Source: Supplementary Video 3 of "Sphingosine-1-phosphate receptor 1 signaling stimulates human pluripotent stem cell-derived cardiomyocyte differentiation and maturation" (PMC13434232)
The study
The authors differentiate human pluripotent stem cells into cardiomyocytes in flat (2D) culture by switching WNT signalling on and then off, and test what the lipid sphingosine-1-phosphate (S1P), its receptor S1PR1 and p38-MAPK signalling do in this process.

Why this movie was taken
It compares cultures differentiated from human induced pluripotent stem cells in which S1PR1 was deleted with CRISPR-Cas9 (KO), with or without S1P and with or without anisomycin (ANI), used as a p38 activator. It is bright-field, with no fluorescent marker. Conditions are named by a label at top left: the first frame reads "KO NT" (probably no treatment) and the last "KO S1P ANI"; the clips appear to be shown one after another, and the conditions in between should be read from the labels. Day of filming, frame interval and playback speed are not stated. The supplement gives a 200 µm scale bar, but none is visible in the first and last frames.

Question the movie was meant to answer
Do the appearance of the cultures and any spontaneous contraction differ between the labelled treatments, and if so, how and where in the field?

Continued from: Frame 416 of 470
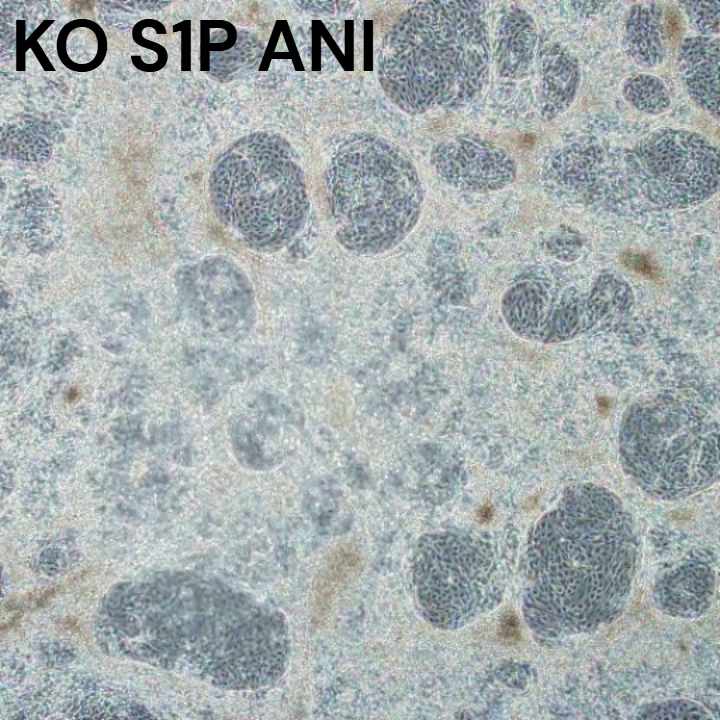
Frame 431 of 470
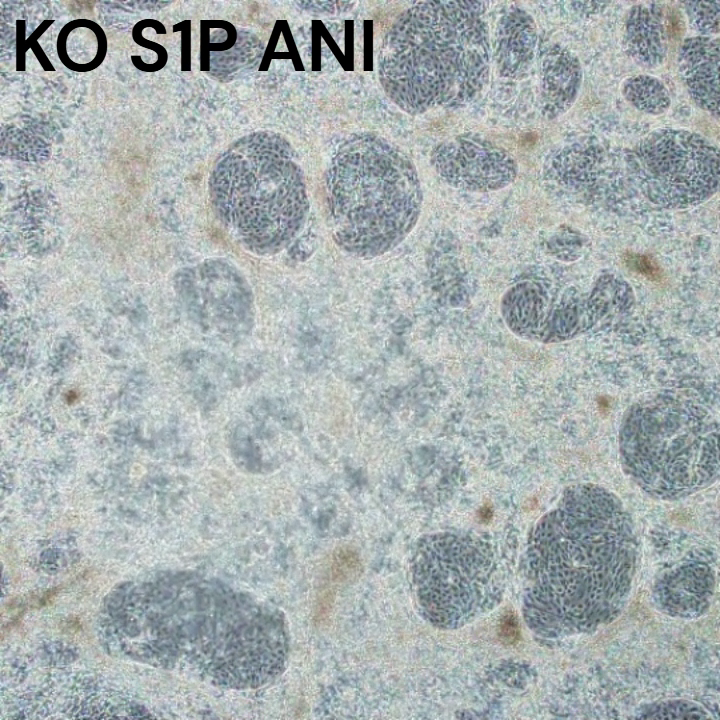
A new wave of contraction rises from the far network, while the tissue around the paired islands relaxes. The far network is shortest near frame 422, the zone beside it near 428, and the wave has just about reached the notched island in the current frame. Meanwhile the lower margins of the pair extend outward again, the nearest faint island moves away from them, and the notched island is carried away by about a tenth of its width before starting to turn back. The large islands on the island-packed side hold still, so neither flicker nor stage drift explains this.

The return near the pair is therefore probably not elastic recoil alone. Cardiomyocytes there can be clearing calcium and releasing cross-bridges, but they are also being stretched by the contracting tissue beyond them, and that active pull probably helps reset them for the next beat.

The far network led in the previous cycle too, and its contractions peaked about 38 frames apart, so this is repeated beating with a consistent direction of spread. The wave may follow electrical excitation from a pacemaking zone beyond or within the far network, although in other human iPSC-derived sheets the order of contraction did not always match the order of excitation (PMC7511828). Without a frame interval there is no rate or speed.

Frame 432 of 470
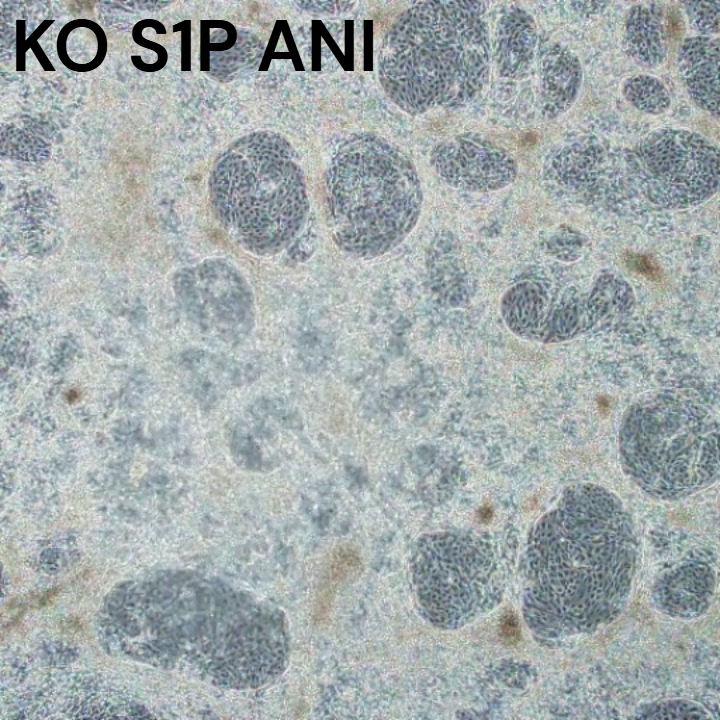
The wave of contraction is passing the notched island, which moves toward the paired islands in this single-frame step together with the network beside it. The faint island nearest the pair has barely moved, and the network on the other side of it is still being drawn the opposite way, so the tissue between is shortening from both sides. The paired islands shift only slightly and the large islands on the island-packed side stay fixed.

This step is therefore not the end of a recoil but the middle of a beat. Cardiomyocytes around the notched island are probably near peak activation, those in the far network are already relaxing and lengthening, and those near the pair have not yet fully shortened. Such a phase difference across continuous tissue fits sequential activation better than a single synchronous twitch, although calcium is not imaged. If the wave keeps its direction, the nearest faint island and then the lower margins of the pair should be pulled next.

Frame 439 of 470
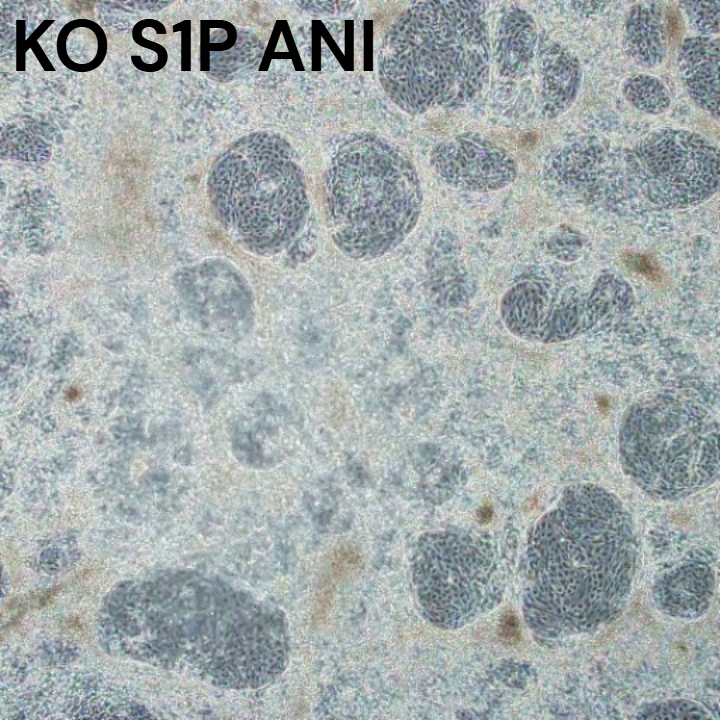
The wave of contraction moves on from the notched island to the faint island nearest the paired islands, so the movement seen in the last step has deepened. The notched island swings back toward the pair by most of the distance it had been carried away, nearly a tenth of its width, and its pale notch becomes more distinct. The nearest faint island follows by a few frames, shortening from its lower end. The lower margins of the pair are meanwhile drawn outward toward the network to their most extended position, as the tissue between them and the nearest faint island tightens. The large islands on the island-packed side hold still, which argues against stage drift.

This order fits cardiomyocytes in the thick tissue being activated one region after another: each zone pulls both on tissue that has already relaxed and on tissue still waiting to fire. The thin islands are probably passive and report which side is pulling harder at each moment. The pull is strong and follows the same route as the earlier wave, which supports rhythmic, conducted beating. The wave has yet to reach the pair.

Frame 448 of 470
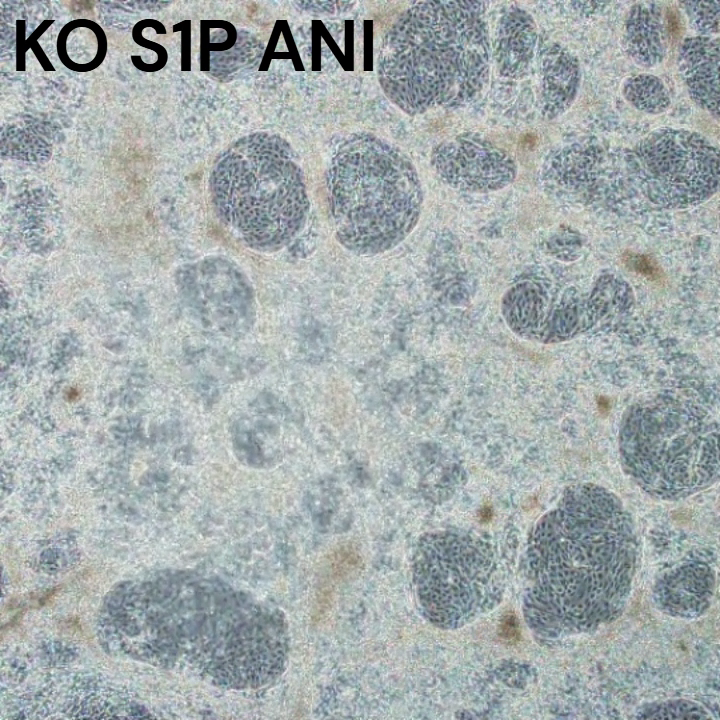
The contraction wave arrives at the paired islands. The network below them is shortest near frame 444, and over about eight frames the lower margins of both islands draw in, the tag of cells between them is carried the same way, and the pair themselves become slightly compressed. The nearest faint island finishes its shift toward the pair. The large islands on the island-packed side stay put, which argues against stage drift.

The notched island hardly moves now because its own neighbourhood has already contracted and is lengthening again, while the far network is back at rest. The tissue near the pair thus fires last. A thin island that first has its margin pulled outward and then pushed in behaves as a passive patch between regions that contract at different times.

The same sequence ran through the same places in the previous wave, about 38 frames earlier, so this is repeated beating with a fixed route. From the far network to the pair the wave takes roughly 22 frames, more than half a cycle, so conduction through this tissue occupies much of each beat. Patchy cardiomyocytes or weak coupling could slow it, but with no frame interval or scale I give no rate or speed.

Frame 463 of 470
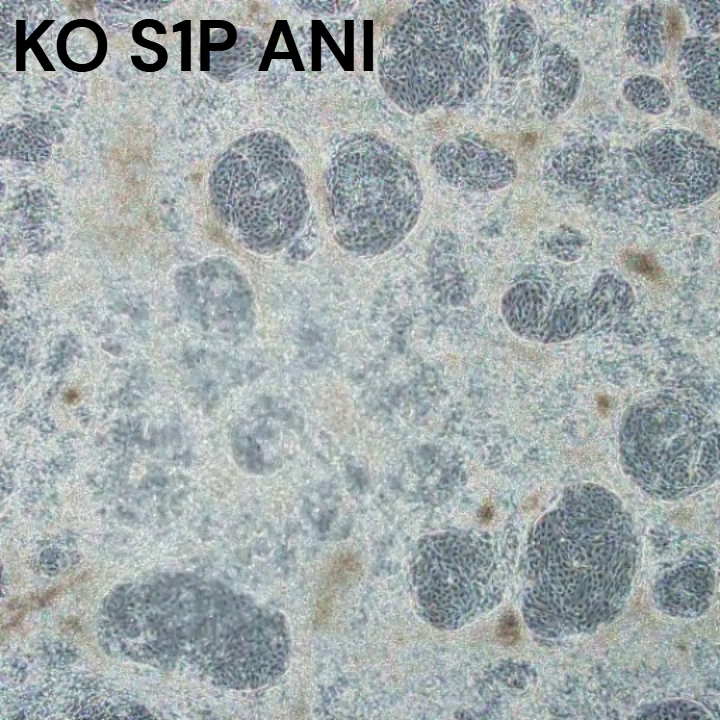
The tissue around the paired islands relaxes from its contraction while the next wave starts in the far network. The tissue near the pair first stays shortened, then lengthens gradually: the lower margins of the pair extend slightly and the nearest faint island settles away from them. From about frame 455 the far network shortens sharply, peaking near 460, and the notched island is carried away from the pair, again by about a tenth of its width. The large islands on the island-packed side hold nearly still, so stage drift is unlikely.

The early, slow part of this return fits cardiomyocytes near the pair clearing calcium and releasing cross-bridges, so that stretched neighbours and matrix restore the layer. The later, larger part is probably active stretch by the newly contracting far network. Calcium is not imaged, so the division is an inference.

The far network has now led three waves, with peaks about 38 frames apart. That regularity, the fixed order of regions and the full reversal each time fit conducted cardiac beating better than steady actomyosin tension, which would not cycle. The rate in real time and any added S1P effect remain unknown.

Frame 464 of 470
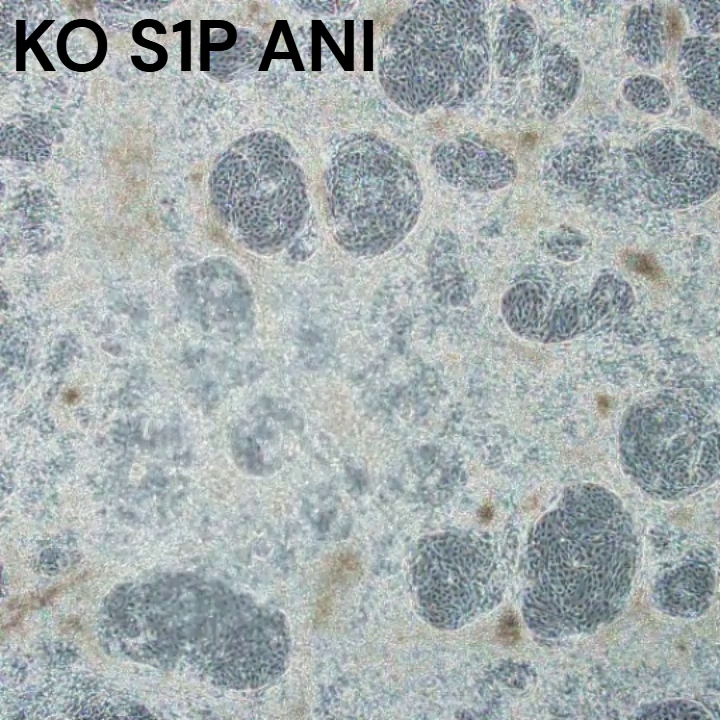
The new contraction is spreading through the network between its far side and the notched island, even within this single-frame step. The notched island and the tissue beside it move away from the paired islands, while the far network moves toward the pair, so the tissue between them is shortening from both sides. The nearest faint island and the lower margins of the pair follow only slightly, and the large islands on the island-packed side stay fixed.

The far network has passed its shortest state, so its cardiomyocytes are probably starting to relax as the next zone becomes active, although calcium and force are not measured. The tissue near the pair is still lengthening and being stretched. The step repeats the order of the earlier waves and therefore supports conducted beating along a fixed route. The notched island should turn back toward the pair once the wave reaches it.

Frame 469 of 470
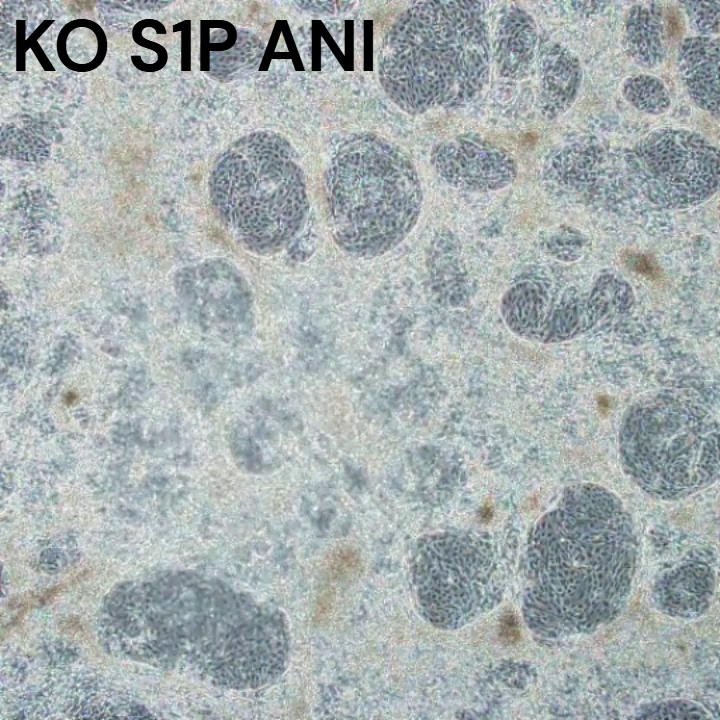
The third wave to start in this clip reaches the middle of the network as the film ends. The zone between the far network and the notched island is shortest near frame 466. At about that moment the notched island reaches its farthest point from the paired islands and starts to turn back, while the nearest faint island and the lower margins of the pair are still being drawn outward. The large islands on the island-packed side hold still. This matches the phase seen about 38 frames earlier, so cardiomyocytes in the thick tissue are probably being activated along the same route again. The clip stops before the wave can reach the pair.

The steady repeat gives regular pacing in frames but no rate in real time.

Across the film, the untreated and S1P-only knockouts showed no visible beating. With anisomycin alone a single mound beat and tugged its surroundings. With S1P and anisomycin, waves of contraction crossed most of a thick network. That fits p38 acting downstream of S1PR1, and the wider movement in the last dish hints that S1P may still add something through other receptors. With one field per condition and an unselective drug, however, neither p38 dependence nor an added S1P effect is established.

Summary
WNT switching can turn human iPSCs into cardiomyocytes, whose coupled contraction pulls on neighbouring cells, so local reversible movement is a readout of function. All four dishes lack S1PR1, and the film shows them in turn. No frame interval is given, so times are frame numbers. The untreated cells (1–122) formed a crowded layer of cobblestone and swirling territories that did not contract. With S1P (123–242), the layer was finer in texture and equally still. With anisomycin alone (243–362), aligned cells surrounded a dense, anchored mound that beat four times, at intervals of about 30–38 frames, narrowing by about 4% and tugging the nearest sheet. With S1P plus anisomycin (363–470), a thick network enclosed rounded islands of polygonal cells. Waves of contraction crossed the network about every 38 frames. They started far from the paired islands (peaks near 384, 422 and 460) and reached them about 22 frames later (near 406 and 444), swinging the faint islands back and forth. Cardiomyocytes are the likely source, but neither their identity nor calcium was imaged.

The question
Largely answered for these fields. Culture appearance clearly differs between labels: continuous layers without treatment and with S1P, a mound with anisomycin, and a network with islands under both treatments. Contraction was absent from the first two dishes in every frame, apart from beats that are tiny or rarer than the clips are long. It was clear in the anisomycin mound, where about a third of the field moved noticeably, and in the combined dish, where about two thirds did, with the large islands on the island-packed side nearly still. The cause is not settled. One field per condition, no receptor-intact control in this film and anisomycin's other targets, including JNK and protein synthesis (PMC12729296), leave p38 dependence unproven. The wider movement with added S1P is suggestive only.

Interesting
Contraction in the combined dish travels. Each region is stretched and then shortens, in a fixed order, and the sweep takes more than half the cycle. Slow conduction through patchy or weakly coupled cardiomyocytes is a likely guess; in other human iPSC-derived sheets contraction order did not always follow excitation (PMC7511828). I am confident of the order and unsure of its cause. Voltage or calcium imaging with connexin 43 staining would test it.

The two anisomycin dishes resemble cultures in the paper's Supplementary Video 1, which does not use the knockout label: its control shows a beating mound, and its S1P culture a network with islands that moves across the whole field. Anisomycin may therefore restore a baseline capacity to beat, and S1P may add to it without S1PR1. Early S1P does enhance cardiomyocyte yield in other receptor-intact human iPSCs (PMC5920079). Confidence is low with one field each. Replicate whole-well imaging, a p38 inhibitor with anisomycin, a JNK inhibitor, constitutively active MKK6 and S1PR2/S1PR3 blockers would help.

Polygonal cells form smooth-edged islands that behave as passive patches. This could reflect sorting of epithelial-like and cardiac populations by adhesion or tension. The pattern is clear, the identities are a guess; troponin T, E-cadherin and vimentin staining, plus earlier time-lapse, would test it.

